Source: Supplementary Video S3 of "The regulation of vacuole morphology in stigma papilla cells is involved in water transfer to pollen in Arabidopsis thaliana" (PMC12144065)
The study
The authors film vacuoles in living papilla cells, the elongated cells on the tip of the Arabidopsis thaliana stigma that receive pollen. They ask how vacuole shape and behaviour relate to the supply of water to pollen, using pollination, chemical treatments and a mutant.

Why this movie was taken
It is the mock control for a set of chemical treatments (E-64d, PDMP, wortmannin) applied to the stigma. The cell is unpollinated, in a Col-0 plant carrying 35Spro-TTS::GFP. Green is GFP targeted to the tonoplast, the membrane around the vacuole, so vacuole outlines are seen rather than their contents. Stigmas received a 0.5 µl drop and were air dried for at least 30 min before imaging. Single panel, one confocal channel, probably the medial slice of a five-slice stack (1 µm steps). In the paper's figures the cell tip is at the top. One frame every 10 s, 0 to 590 s. Scale bar 10 µm.

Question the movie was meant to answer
How do the vacuoles of an unpollinated papilla cell look and behave over about 10 min after mock treatment?

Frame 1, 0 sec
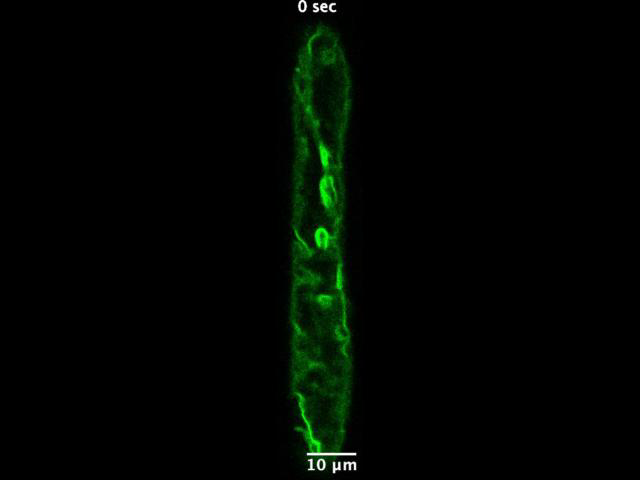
An unpollinated stigma papilla keeps most of its water in its vacuole, behind a tonoplast that passes water through aquaporins and solutes through pumps and transporters. In plant cells generally, that store sustains turgor, and cytoplasm is confined to a thin layer under the wall and to strands crossing the vacuole. Actin and myosin move these strands and reshape the membrane. When pollen lands, the papilla must release water to it, so the study asks whether vacuole form is tied to that supply. This mock-treated cell gives the baseline for drugs that inhibit cysteine proteases (E-64d), sphingolipid synthesis (PDMP) or PI3-kinase (wortmannin).

At the start, TTS::GFP outlines large unlabelled lumens reaching close to the wall, so the cell looks highly vacuolated and intact. Toward the tip, a tonoplast-lined strand, probably cytoplasmic, slants through the vacuolar space. Along the middle, the tonoplast forms compact rings and ovals a few micrometres long, much brighter than the peripheral membrane. These could be bulbs, where folded tonoplast stacks up, or small separate vacuoles; one optical slice cannot decide, and overexpressed GFP fusions can promote bulbs. Toward the base, wavy folds and short partitions suggest a more subdivided or infolded vacuole. One frame cannot show how mobile any of this is.

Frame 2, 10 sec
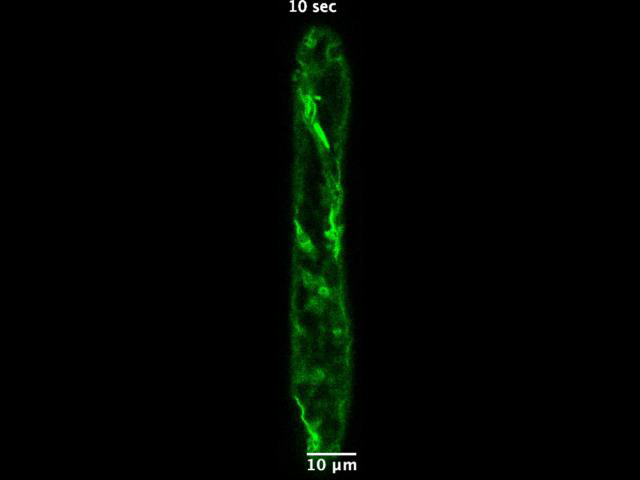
The tonoplast is being reshaped quickly, within a single 10 s interval, while the papilla keeps its outline. That separates membrane movement from any obvious change in cell volume or turgor. The bright ovals and ring along the middle are gone from this slice. A straight rod about 5 µm long and a folded loop now lie along the slanting strand nearer the tip, and a branched mass of membrane has gathered along one flank. On the opposite flank, a single fold has become a wedge-shaped pocket, and small loops appear at the tip.

The likely driver is actomyosin streaming, which in plant cells commonly moves material at micrometres per second, fast enough to carry or stretch these structures between frames. For the same reason I cannot say whether the ring unfolded, moved along the strand or left the focal plane. The basal wavy fold stays put, so a shift of the whole cell or focus is an unlikely explanation; that membrane may be more firmly held.

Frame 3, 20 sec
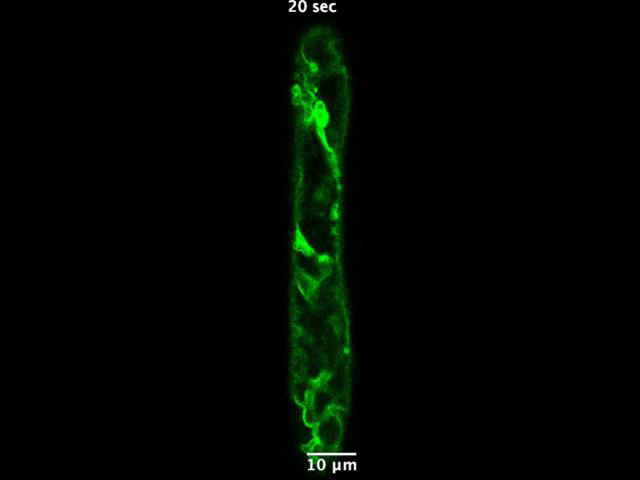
The tonoplast keeps reorganising along the papilla while the cell outline holds, so its folds and partitions look short-lived. Where the rod and folded loop lay near the tip, the membrane now forms a dense body about 5 µm long. It has a ring-like end and tapers into the strand along the flank. Such intense TTS::GFP signal suggests several tonoplast layers packed below resolution, which favours folded or bulb-like membrane over a simple small vacuole. Beside it, small rings cluster against the opposite flank, either little vacuoles or cross-sections of tubules.

Mid-cell, the wedge-shaped pocket now continues into a bridge across most of the vacuolar space, probably a cytoplasmic strand or sheet pulled by actomyosin or moved into this slice. The branched mass opposite has thinned to a few beads.

At the base, curved partitions now outline a rounded compartment about 5 µm wide, so my suggestion that the membrane there is more firmly held looks wrong.

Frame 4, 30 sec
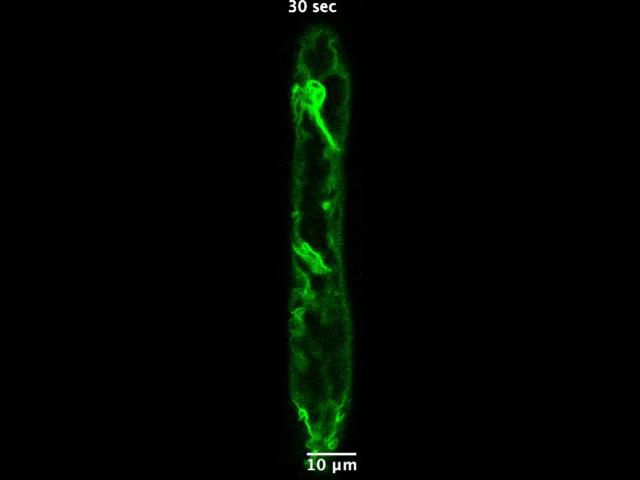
The tonoplast keeps its dense folded body near the tip but moves and stretches it, so some structures last at least 10 s while others turn over. The body, if it is the same one, has shifted about 4 µm tipward and toward the flank where the small rings clustered. It now touches a faint membrane line that reaches both flanks and closes off a small tip lumen, so a thin partition lies just beyond it. Its tail is a straight strand, roughly 9 µm long, crossing the lumen to the opposite flank. That straightness suggests tension, probably from actomyosin pulling on a cytoplasmic strand; 0.4 µm/s is a minimum average speed. Loops within the head again favour folded membrane over a simple vacuole.

The rings beside it have given way to thin membrane lines running along the flank, which fits tubules or folds being drawn out, though refocusing could contribute. Mid-cell, the bridge has become a stack of roughly parallel folds ending inside the lumen. At the base, the rounded compartment is no longer in this slice, and membrane follows both tapering flanks, so that partition was either brief or mobile. The cell outline still holds.

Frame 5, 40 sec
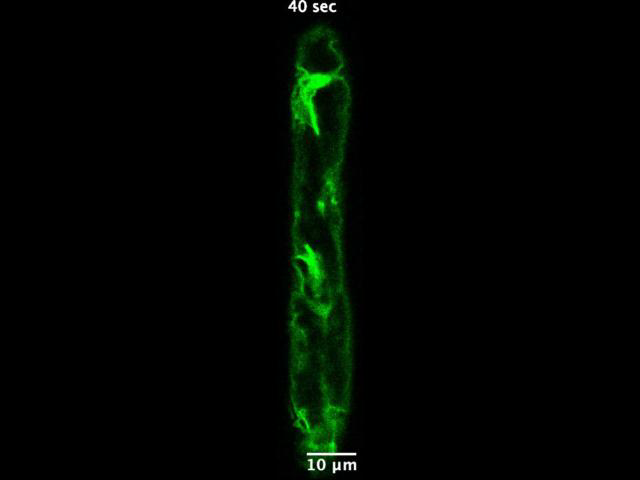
The papilla now thickens the partition near its tip by spreading folded membrane along it. The faint line seen at 30 s already closed off the tip lumen, so the lumens were not newly divided in this interval. The dense body has flattened from a ringed head into a wedge against that line, making the boundary of a tip lumen about 8 µm across much brighter. The added layers are probably spare tonoplast carried in cytoplasm. Because tonoplast sheets can bend around the focal plane, the two lumens may still be continuous.

The body's tail has swung about 5 µm at its far end and now stops inside the lumen. It stays straight without a visible anchor on the opposite flank, which weakens my reading of a strand under tension. An edge-on, double-layered fold, or a strand continuing out of focus, fits as well.

Mid-cell, the parallel folds have splayed into fingers. Below them, a V-shaped junction leads into a faint membrane running baseward, probably cytoplasm-lined. Remodelling thus continues along the whole cell, while its outline, and presumably its volume, holds.

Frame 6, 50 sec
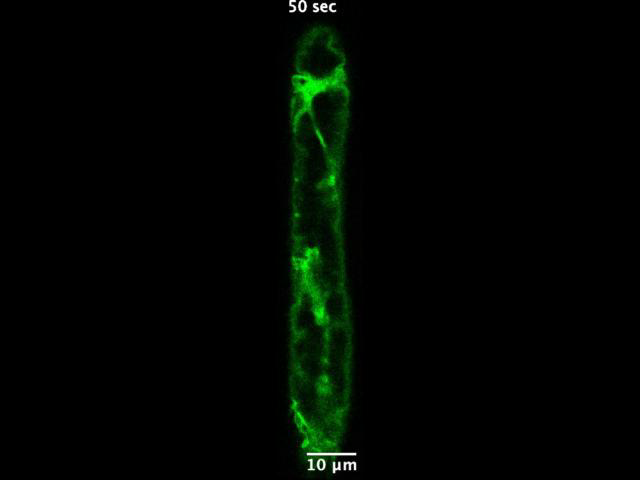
The tonoplast keeps its partition near the tip for a third frame and thickens it further, while the membrane attached to it is drawn out into a branching junction. The dense body has spread along the partition, with membrane now thickened almost across the cell and a small loop opening at one flank. Its tail forks: a short arm curves to the near flank, and a much thinner straight arm runs toward a bright patch on the opposite flank. That favours a cytoplasmic strand after all, so I was too quick to weaken the tension reading at 40 s. Actomyosin pulling probably thins it, although a tilted sheet cut by this slice could look similar.

Mid-cell, the fingers have given way to a loose trail of membrane from one flank through the former V-junction, then baseward as a beaded line to a small cluster. This probably marks a strand carrying folded membrane, but its direction of travel is unclear. The cell outline is unchanged, so remodelling still needs no visible volume change.

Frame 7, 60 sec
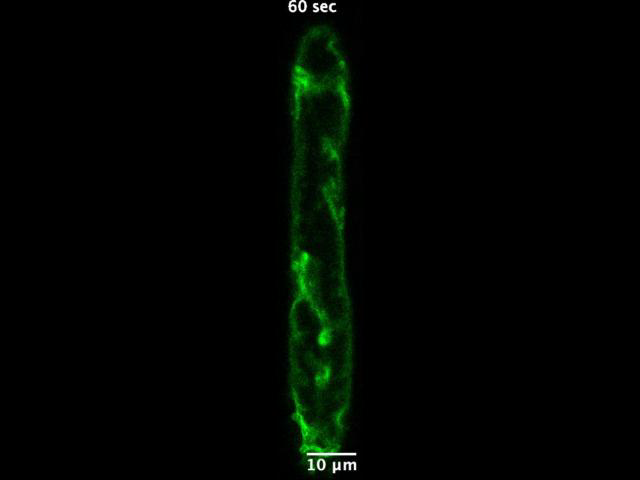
The papilla is dismantling its tip partition, or moving it out of this slice, so the dense membrane there lasted about 20 s. Tonoplast signal has drained from the middle to both flanks: a compact patch remains on one side and a streak runs baseward along the other. A faint haze still spans the gap, probably a single or tilted sheet where several layers were packed before. The forked tail is gone, and loose folds and a short slanting strand now lie near the opposite flank, perhaps its remnants.

Mid-cell, the loose trail has tightened into a smooth strand about 15 µm long, branching around an oval lumen and ending in a bright knob. If the knob is the bright spot of the last frame, it moved about 4.5 µm baseward, or 0.45 µm/s, within the range of actomyosin transport. That gives a tentative direction I lacked at 50 s. Below it, the small cluster stays near its place but has become a hook. The cell outline holds.

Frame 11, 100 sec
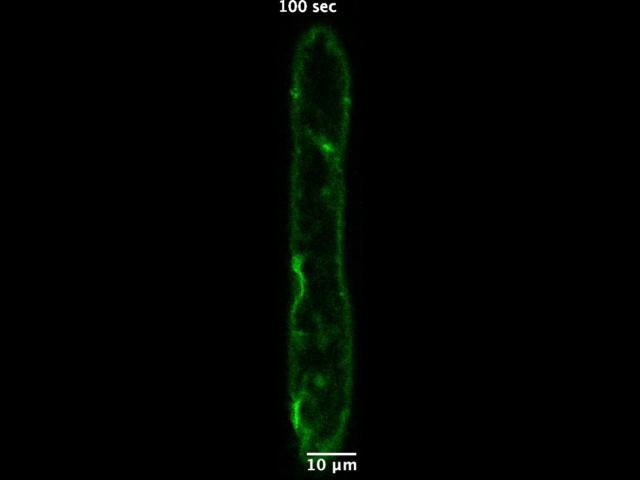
The papilla now shows a simpler vacuole in this slice: its central membranes clear or gather at the flanks while the outline holds. The tip partition withdraws stepwise, from a slanting sheet to a clump at one flank and then a ring about 1 µm wide, so the tip lumen now runs on toward mid-cell. That supports dismantling, probably by retraction into the peripheral cytoplasm. Further baseward, a new slanting strand carries a bright knot, so strand formation or movement continues.

Mid-cell, a dense folded head stays on the same flank for 40 s, so some tonoplast is anchored longer than I had implied. Its branch fades while the remaining membrane settles into a smooth curve near the wall. A bright body drifts baseward until 80 s, then dims, consistent with transport, though it may have merged with the hook.

At the base, folds smooth around a rounded lumen, then leave a 5 µm flank streak. Slight focus drift could exaggerate the clearing, since basal signal also dims.

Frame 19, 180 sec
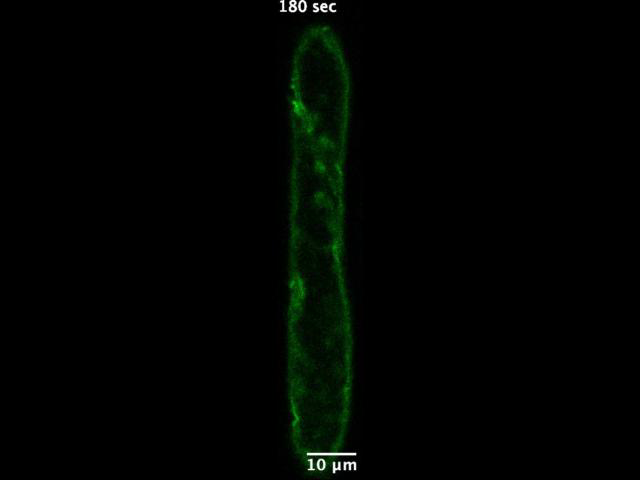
The papilla now behaves differently along its length: tonoplast keeps turning over in the tip half, while the basal half settles into one broad lumen. By 110 s the slanting strand spans the cell, its knot probably now a hook on the far flank, and by 130 s it has faded. A dense streak on that flank, if it is one structure, then moves tipward from mid-cell between 130 and 150 s at about 0.6 µm/s, forking as it goes. That is consistent with actomyosin transport and opposite to my earlier baseward drift, so traffic probably runs both ways. Membrane then collects on both flanks near the tip, and by 180 s mainly opposite the streak's flank, with faint rounded patches in the lumen. My simplification at 100 s was therefore only temporary there.

Mid-cell, the wavy fold detaches partly from the wall, then compacts on the same flank, supporting anchoring. Basal membrane loops, fades and returns as a thin bent streak, perhaps partly through focus. The outline still holds.

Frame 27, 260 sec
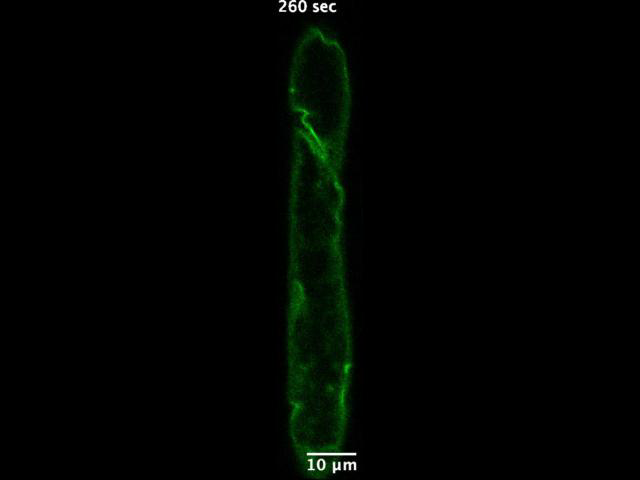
The papilla rebuilds a tonoplast-lined crossing near the tip. Membrane on one flank is drawn into a slanting strand by 190 s, gathers into a dense clump at 210 s, loosens, then extends again from 230 s. By 260 s two roughly parallel lines converge on the opposite flank, which suggests cytoplasm with tonoplast on each side. The tipward line was straight at 250 s but is now kinked near its origin, so tension there has probably slackened, or neighbouring membrane pushes on it. Actomyosin remains the likely driver, and repeated crossings suggest that building and dismantling alternate. The rounded patches in the lumen fade or give way to signal near the far flank, perhaps feeding the strand.

Mid-cell, the anchored membrane opens into a smooth bulge about 7 µm long. My "compacted fold" was therefore probably tonoplast draped over a cytoplasmic pocket, possibly holding the nucleus, which is unlabelled. The basal lumen stays broad, with small flank folds. At the apex, the tonoplast dips locally, without clear cell shrinkage.

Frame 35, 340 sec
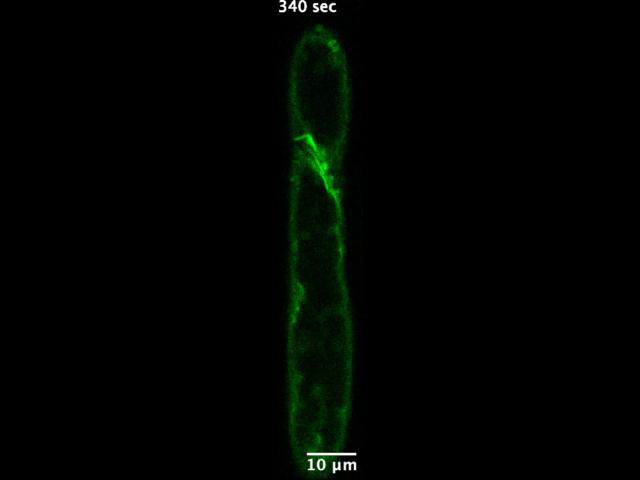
The papilla keeps its crossing near the tip and repeatedly refolds its tonoplast. By 290 s the slanting membrane is a narrow loop with its head in mid-lumen and its stem on the far flank. By 300 s it is a hairpin projecting about 6 µm tipward, with a thin arm to the near flank that becomes a Y-junction at 310 s. The hairpin is not free: a faint line runs from its tip to the near flank at 300 s, and another to a dense clump on the apical far flank at 320 s. By 330 s its point reaches about 2 µm farther tipward, then by 340 s the membrane is again a kinked slant. So the hairpin was probably a fold drawn out along a thin strand by actomyosin, and it sagged when that link was lost or left the slice. Rounded lumen edges on both sides fit a thick partition, though the lumens may connect out of plane.

At the apex, the dip deepens into loops and, by 300 s, a brief bridge about 6 µm below the tip. It then collapses to one flank and mostly clears by 340 s, so cytoplasm probably gathered there and streamed away.

Mid-cell, the anchored bulge stays put but flattens, which fits a deformable pocket and weakens my nucleus suggestion. The cell outline holds.

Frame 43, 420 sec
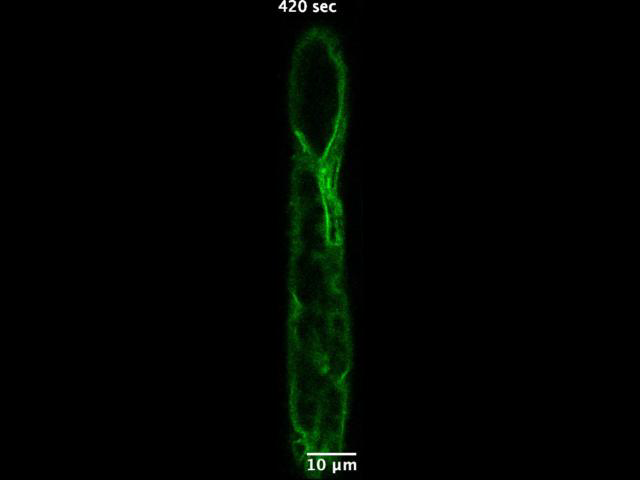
The papilla opens its slanting crossing into a broad bridge, probably cytoplasm, then stretches it baseward. Tonoplast lines separate already at 350–360 s, and by 390 s one bounds the tip lumen and another the main lumen, with a membrane-filled wedge between them on the far flank. This strengthens the thick-partition reading, though the lumens may still connect out of plane.

The wedge's dense baseward end advances about 13 µm between 380 and 420 s, near 0.3 µm/s on average and fastest in the last 10 s, if it is one structure. By 420 s parallel membranes run along that flank to a blunt, U-shaped end, while the arms to the near flank fade. Actomyosin streaming is the likely driver, carrying cytoplasm with spare folded tonoplast. The tip lumen narrows to a point as if drawn along.

At the apex, a small hooked infolding at 380–390 s flattens again. Mid-cell, the anchored bulge shrinks to a short oblique flap at the same site. The basal half regains faint inner membranes, so its settling was temporary, unless focus shifted. The outline holds.

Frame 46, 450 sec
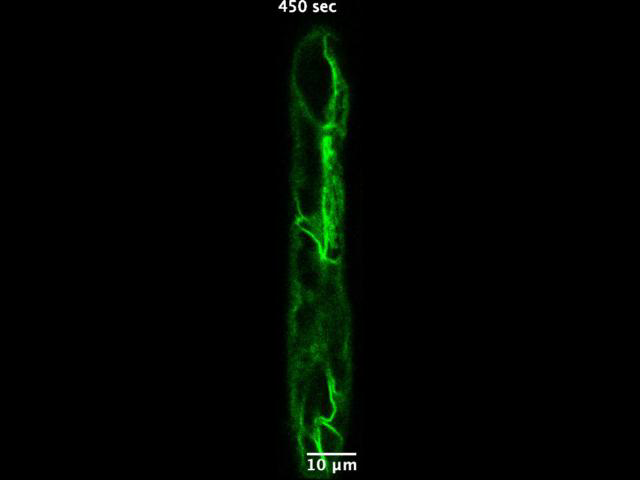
The papilla keeps moving its bridge baseward while a new crossing appears behind it, so this slice changes from two lumens to at least three. From 420 to 450 s, the junction with the near-flank arm slides about 17 µm, near 0.55 µm/s, and the arm's wall attachment follows. Cytoplasm flowing along the wall probably carries both, presumably by actomyosin. The U-shaped end advances only about 4 µm, so the junction nearly catches it, and tonoplast packs into a dense column roughly 25 µm long.

The tip lumen did not simply get drawn along: from 440 s new membrane closes it off, leaving a side lumen beyond, though the two may connect out of plane. At the apex, tonoplast lifts from the far wall, probably around cytoplasm.

The mid-cell flap fades, so its anchoring also looks temporary. At the base, a flank fold gives way to a sharp, branched zigzag strand inside the lumen, supporting renewed remodelling there.

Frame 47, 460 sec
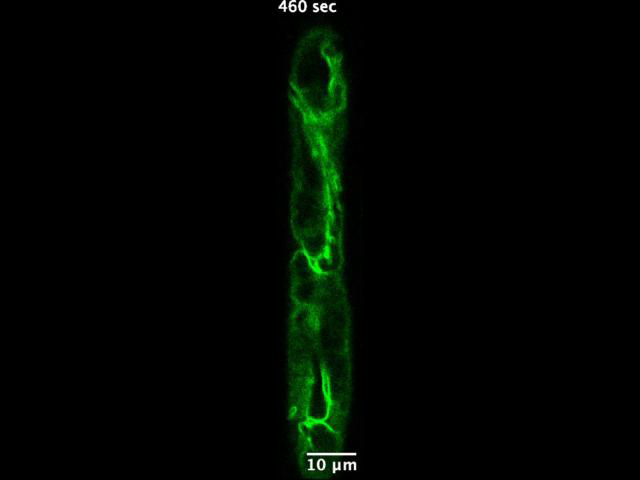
The papilla now resolves its crossings into rounded tonoplast boundaries, so this slice looks more compartmentalised while the cell outline holds. At the base, the zigzag becomes the end of a lumen about 4 µm wide: its transverse junction stays at the same level but extends toward the near flank, where a fainter side wall appears. What I called a strand at 450 s was therefore probably part of a partition between lumens. The lumen's far-flank wall is split into two lines that merge, fitting tonoplast on both sides of a thin cytoplasmic layer. A ring about 2 µm long near the opposite wall could be a small vacuole or a tubule in section.

The bridge's near-flank arm keeps sliding baseward, by about 6 µm at the wall, while its junction advances only about 2.5 µm. The arm becomes shorter and curved as the dense column loosens, so transport probably continues unevenly. Small rounded lumens appear beyond it. Near the tip, the new crossing is now a cup-shaped partition.

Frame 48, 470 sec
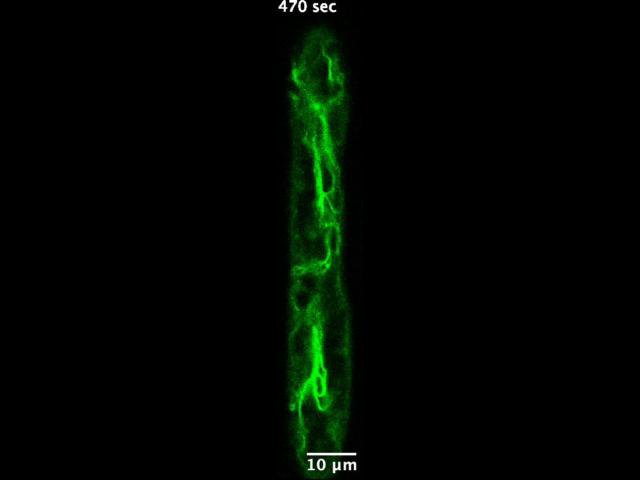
The papilla refolds its basal tonoplast within 10 s, turning a broad lumen profile into a dense, branched column. The lumen about 4 µm wide and its transverse junction are gone from this slice. In their place, packed membrane extends roughly 9 µm farther tipward, then splits into a long arm toward the near flank, a closed loop with a lumen only about 1 µm wide, and a hook. Actomyosin probably pulled the partition together and tipward, although a sheet sweeping through focus could look similar. Either way, a rounded boundary does not mean a stable compartment, so my compartmentalisation reading at 460 s was only momentary at the base. The small ring stays in place but shrinks, which favours a tubule changing its cross-section.

The bridge's junction has stalled while its arm's wall attachment moves about 4 µm baseward, leaving the arm nearly transverse. Tipward, the dense column separates into strands around slender lumens. The cup-shaped partition persists but narrows into a Y: arms reach both flanks, and its centre sits about 2–3 µm farther tipward, joined to the column. Membrane is therefore being drawn out in both directions from the bridge. The cell outline holds.

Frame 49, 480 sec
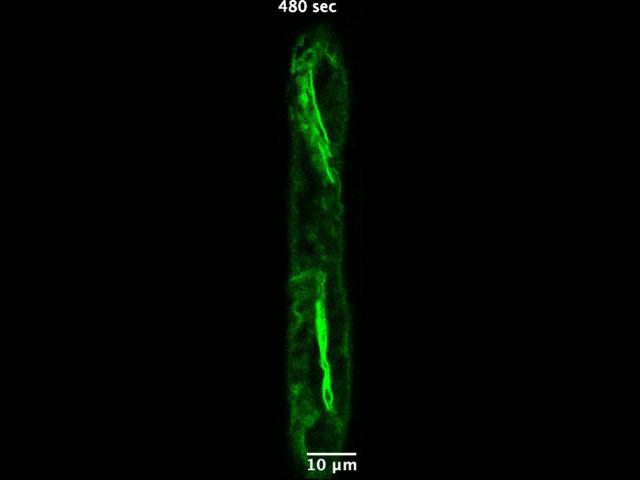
The papilla pulls its tonoplast into two straight, separate bundles within 10 s, clearing membrane between them. Near the tip, the loosened column becomes a pair of closely spaced lines about 23 µm long, slanting from the near flank by the apex to the far flank. Both ends lie roughly 9 µm farther tipward, so if it is the same structure it moved at about 0.9 µm/s while the bridge's arm slid 1–3 µm baseward and dimmed. Their connection is no longer in this slice. Actomyosin probably drove this opposing movement; the straight double line fits a thin, stretched cytoplasmic layer between two tonoplasts. Diffuse signal toward the near flank may be tilted membrane.

At the base, the column loses its long arm and hook and narrows into a rod of similar width along much of its length. Small terminal and mid-rod openings remain, so it is probably folded membrane rather than solid aggregate. Its tipward end now lies close to the bridge, perhaps joined. The outline holds.

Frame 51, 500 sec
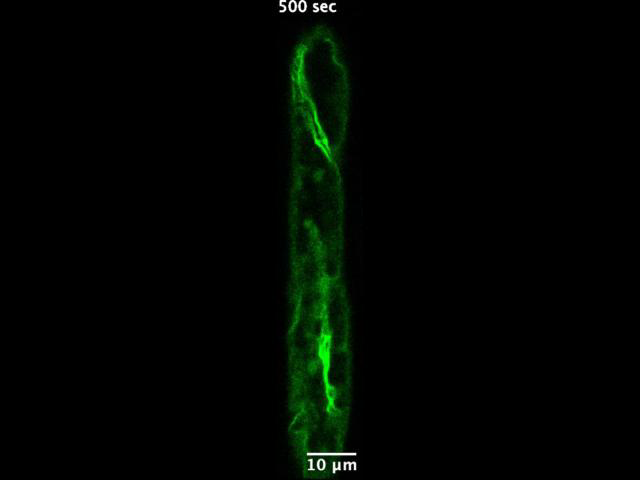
The papilla opens its tip lumen by moving folded tonoplast against the near flank, while stretching its basal rod toward the tip. The paired membranes first thicken and enclose small lumens by the near wall at 490 s, then by 500 s lie close along that wall, so the tip lumen is broader and the apical loops have cleared. Their far-flank contact slides about 4 µm tipward, near 0.2 µm/s, slower than much of the earlier movement. Cytoplasm probably drains from between the tonoplast layers into the peripheral layer.

At the base, the rod keeps its basal end at the same level while its dense part contracts from about 22 to 15 µm and bunches into a knot. A diffuse column extends beyond it, advancing roughly 9 µm tipward after 490 s. Actomyosin may be drawing membrane out from a held end, although a tilting sheet could also look diffuse. The bridge's near-flank arm is gone from this slice. The cell outline holds.

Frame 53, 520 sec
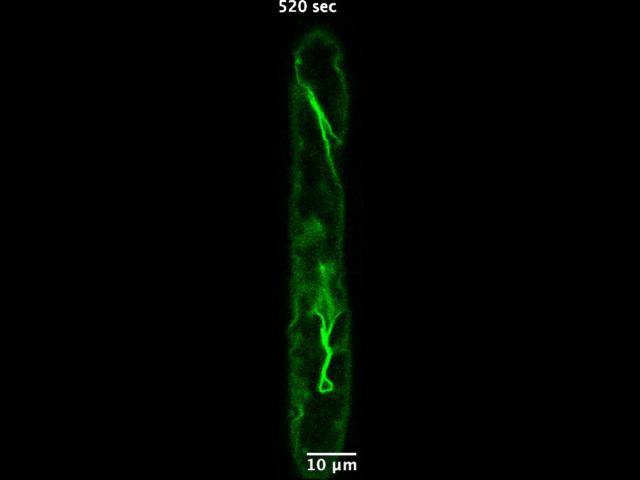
The papilla stretches its tip bridge back across the vacuole and opens its basal rod into a funnel. By 510 s the paired membranes near the tip have mostly merged into a slanting band, whose far-flank contact is about 5 µm farther baseward, then nearly holds to 520 s. A side arm splits off toward the same flank, leaving a wedge up to 9 µm wide at the wall. This fits a cytoplasmic bridge lined by separating tonoplasts. Meanwhile folds on the apical near flank thin to one line and a small spot, so that membrane was probably drawn into the band.

At the base, a slender loop within the column at 510 s gives way by 520 s to two splayed arms, one reaching the far flank. The rod's basal end retracts about 4 µm tipward and ends in a loop, so I was wrong to call it held. Actomyosin probably pulls folded tonoplast tipward. Diffuse patches beyond suggest tilted sheets. The outline holds.

